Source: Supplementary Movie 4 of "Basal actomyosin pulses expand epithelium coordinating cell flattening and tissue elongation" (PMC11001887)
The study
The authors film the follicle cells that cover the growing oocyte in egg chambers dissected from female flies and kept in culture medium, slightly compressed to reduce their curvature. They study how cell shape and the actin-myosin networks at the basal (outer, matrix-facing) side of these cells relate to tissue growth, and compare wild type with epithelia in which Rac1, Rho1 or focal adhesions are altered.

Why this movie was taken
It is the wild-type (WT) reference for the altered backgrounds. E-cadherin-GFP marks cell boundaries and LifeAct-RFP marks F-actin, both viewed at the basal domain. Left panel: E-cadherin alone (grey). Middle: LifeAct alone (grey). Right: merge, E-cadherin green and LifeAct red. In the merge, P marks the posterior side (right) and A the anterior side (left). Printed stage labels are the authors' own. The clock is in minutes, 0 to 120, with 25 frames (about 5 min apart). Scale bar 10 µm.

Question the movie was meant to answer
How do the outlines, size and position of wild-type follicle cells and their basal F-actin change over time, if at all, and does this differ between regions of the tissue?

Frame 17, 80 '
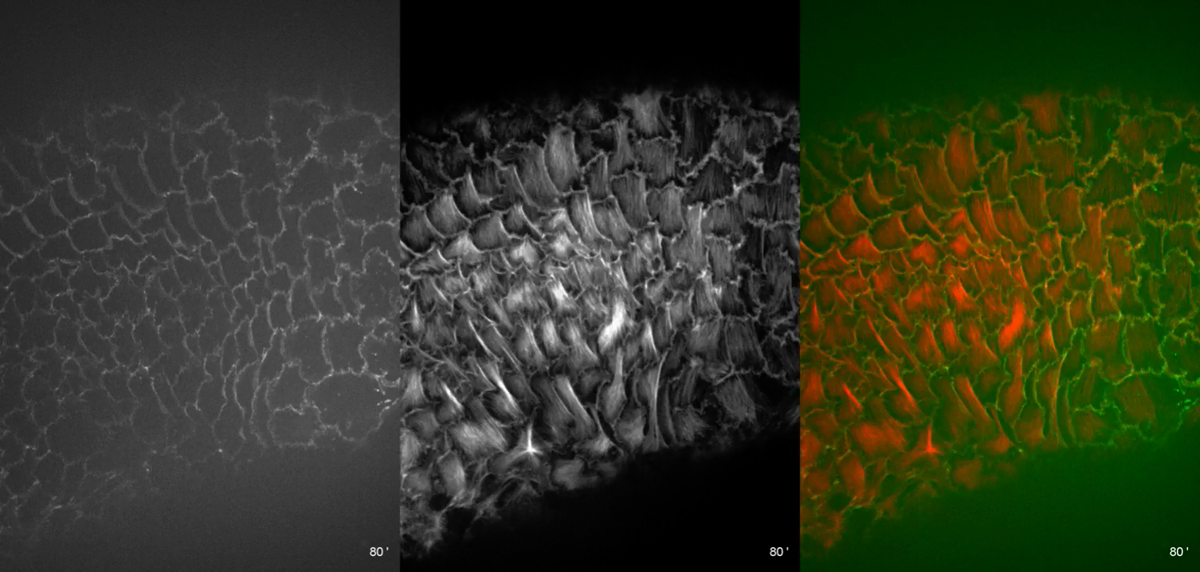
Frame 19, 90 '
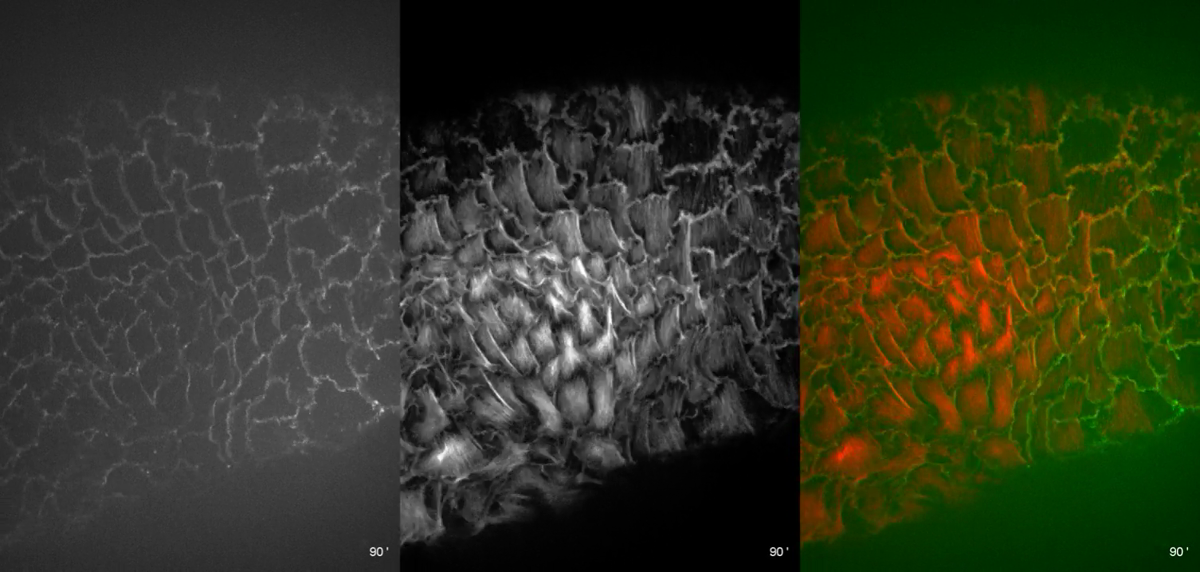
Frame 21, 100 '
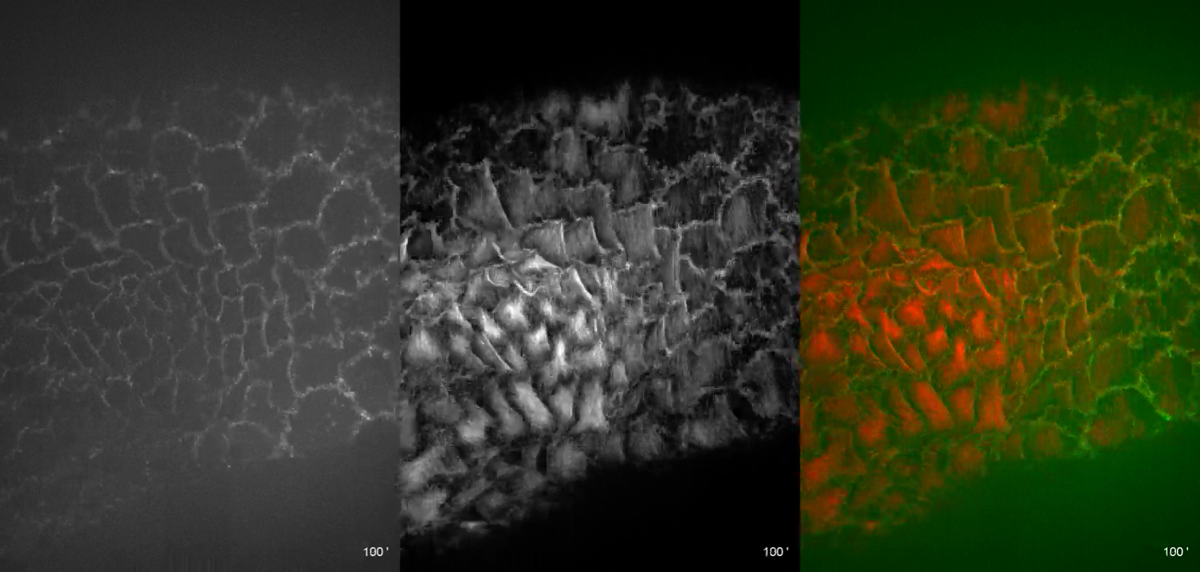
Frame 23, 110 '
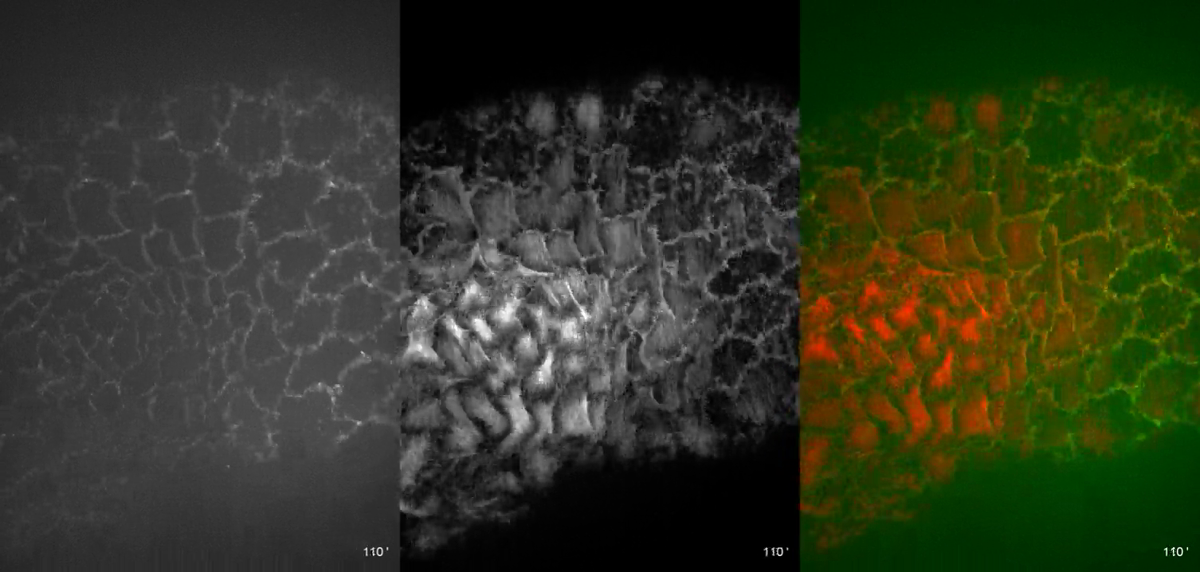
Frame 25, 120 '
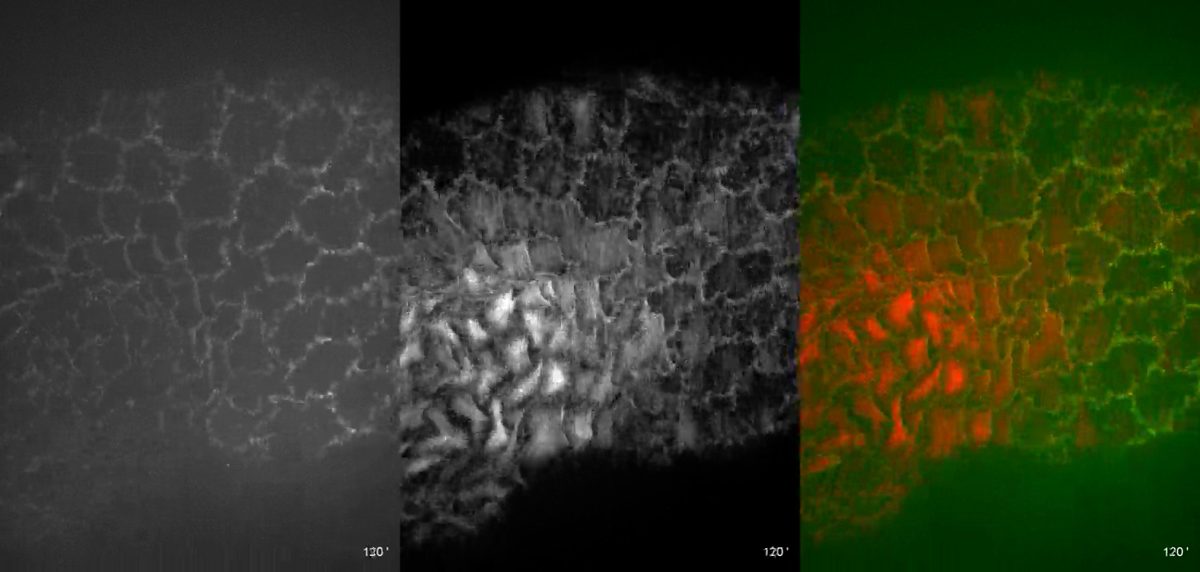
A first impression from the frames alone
The wave goes around an island that keeps small cells and strong F-actin. Seen: from about 80' a compact central group stays small and F-actin-rich, while cells posterior to it and along one lateral margin become wide and weakly bundled. The boundary sharpens by 90' and persists to 120'. At 0' the future island is not distinguished by obvious F-actin or outline differences. Inference: the tissue may contain a patterned zone that does not respond (for example by dorsoventral fate), or the island may be jammed by converging expansion. Coverslip compression, strongest at the centre, is a competing explanation.

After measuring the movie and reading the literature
Cell-spreading wave skirts the top-centre of the egg
In one filmed fly egg chamber, a wave of cell widening from the back left a central patch of small, actin-dense cells; the source paper already reports and draws such a patch as dorsal-central cells that do not spread, although the actin it plots there behaves differently from this movie.

What could not be tested comes first: this movie has no dorsal marker, no uncompressed control and no force measurement, so the cause of the pattern is open here.

What is seen, in one egg chamber: follicle cells widen in a wave from the posterior that leaves a central zone of small, actin-dense cells. Median areas start alike (centre 107, posterior 112, upper flank 124 um2). At 80' centre and posterior medians are still equal (81, 83). At 95' they are 89 (n=11) and 155 (n=12), with slightly overlapping quartiles, and at 105' 52 (n=6) and 283 (n=10). Later areas were not measured. The centre-to-posterior LifeAct ratio is 1.32 at 0', 1.54 at 80' and 2.30 at 120'. So the split comes after 80', somewhat later than the first reader said; the centre is already brighter at 0'; and the zone is an open tongue reaching the anterior image edge, not a closed island. Normalised LifeAct texture is lower in the centre, which does not support stronger bundling there. Frame brightness is pinned and late frames are blurred.

The layout repeats in 1 of 5 other movies, the only one with a stated dorsal view: 127 um2 (n=7) in the centre against 264 (n=11) posterior at 150'. Movies 3 and 7 end with wide central cells, orientation unknown. With the paper's ventral series, in which the centre spreads, this makes compression an unlikely general cause without excluding it here.

The source paper already reports the zone: dorsal-central columnar cells are exempt from spreading, Fig. 1l draws it, Supp. Fig. 2k-o quantifies a dorsal 'No wave Area', and the authors tell a referee that middle dorsal cells skip the wave. Matching Movie 4 to it is an inference from shape; Fig. 3a's axis could be read against it. Dorsal cells are separately programmed for appendages, a plausible, untested reason.

What is left over is the actin. Supp. Fig. 2o has no-wave F-actin falling and wave F-actin rising; Movie 4's late ratio goes the other way, in 1 movie, and 0 of 4 other LifeAct movies show the rise. In Movie 1 the centre is poor in Myosin-II (29 against 61). Dilution in widening posterior cells and uneven focus may explain it. Optical flow failed against segmentation and is set aside. Figs 2 and 4-7 and the remaining supplementary figures were not opened. This is a known pattern with a loose end, not a finding.

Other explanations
(1) Coverslip compression at the centre, about 0.1. For: the bright zone lies at 0.50-0.59 of tissue width. Against: central cells widen in Movies 3 and 7, presumably mounted alike, and the paper's ventral series draws all cells spreading. Not tested in this specimen. (2) Jamming by converging expansion, about 0.15 as contributor. For: optical flow moves upper and posterior tissue 42-44 um and the centre about 14 um. Flow is unreliable: it gives late-dim cells an area factor of 0.69 where segmentation shows posterior growth. Force was not tested. (3) Delay (wave not yet arrived), about 0.1. Movie 1's zone persists to 150'; Movie 4 stops at 120'. (4) Focal tilt or display scaling exaggerating the bright centre, about 0.4 as contributor: central E-cad contrast falls 4.2 to 2.5, posterior 6.0 to 5.1, and central LifeAct texture is low. It is unlikely to make the area difference alone, but it weakens the late central areas.

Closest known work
Nearest: PMC11001887 (source, opened), same non-spreading dorsal centre; what is left is only the opposite F-actin trend in one movie. PMC7534437 (opened): at S10B follicle cells over the oocyte are columnar and two patches (about 11 floor and 52 roof cells each) are programmed to make dorsal appendages; a fate basis for a distinct dorsal field, with no basal expansion wave in the passages read. PMC3967936 (abstract only): dorsal broad/rhomboid patterning. PMC7263567 (abstract only): integrins and basal actomyosin in follicle cells; no dorsal non-responding zone in the abstract.

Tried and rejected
First watershed over-split large cells; replaced by boundary-strength merging. Optical-flow area factors rejected: 0.46 late-bright and 0.69 late-dim at 120', shrinkage where segmentation shows growth; intensity back-tracking from the same flow (rho 0.42 between 0' and 120') is only suggestive. Movie 1 centre at frame 60 gave 1 segmented cell and was not used. Raw central LifeAct rise (84 to 109) not used because the frame mean is constant. Central density times area falls (about 9,000 to 5,500), which would mean loss rather than gain of F-actin per central cell, but rests on the weak 52 um2 (n=6); basal constriction is not claimed. Movie 5's ratio (2.20 to 1.33) comes from a bright anterior edge.

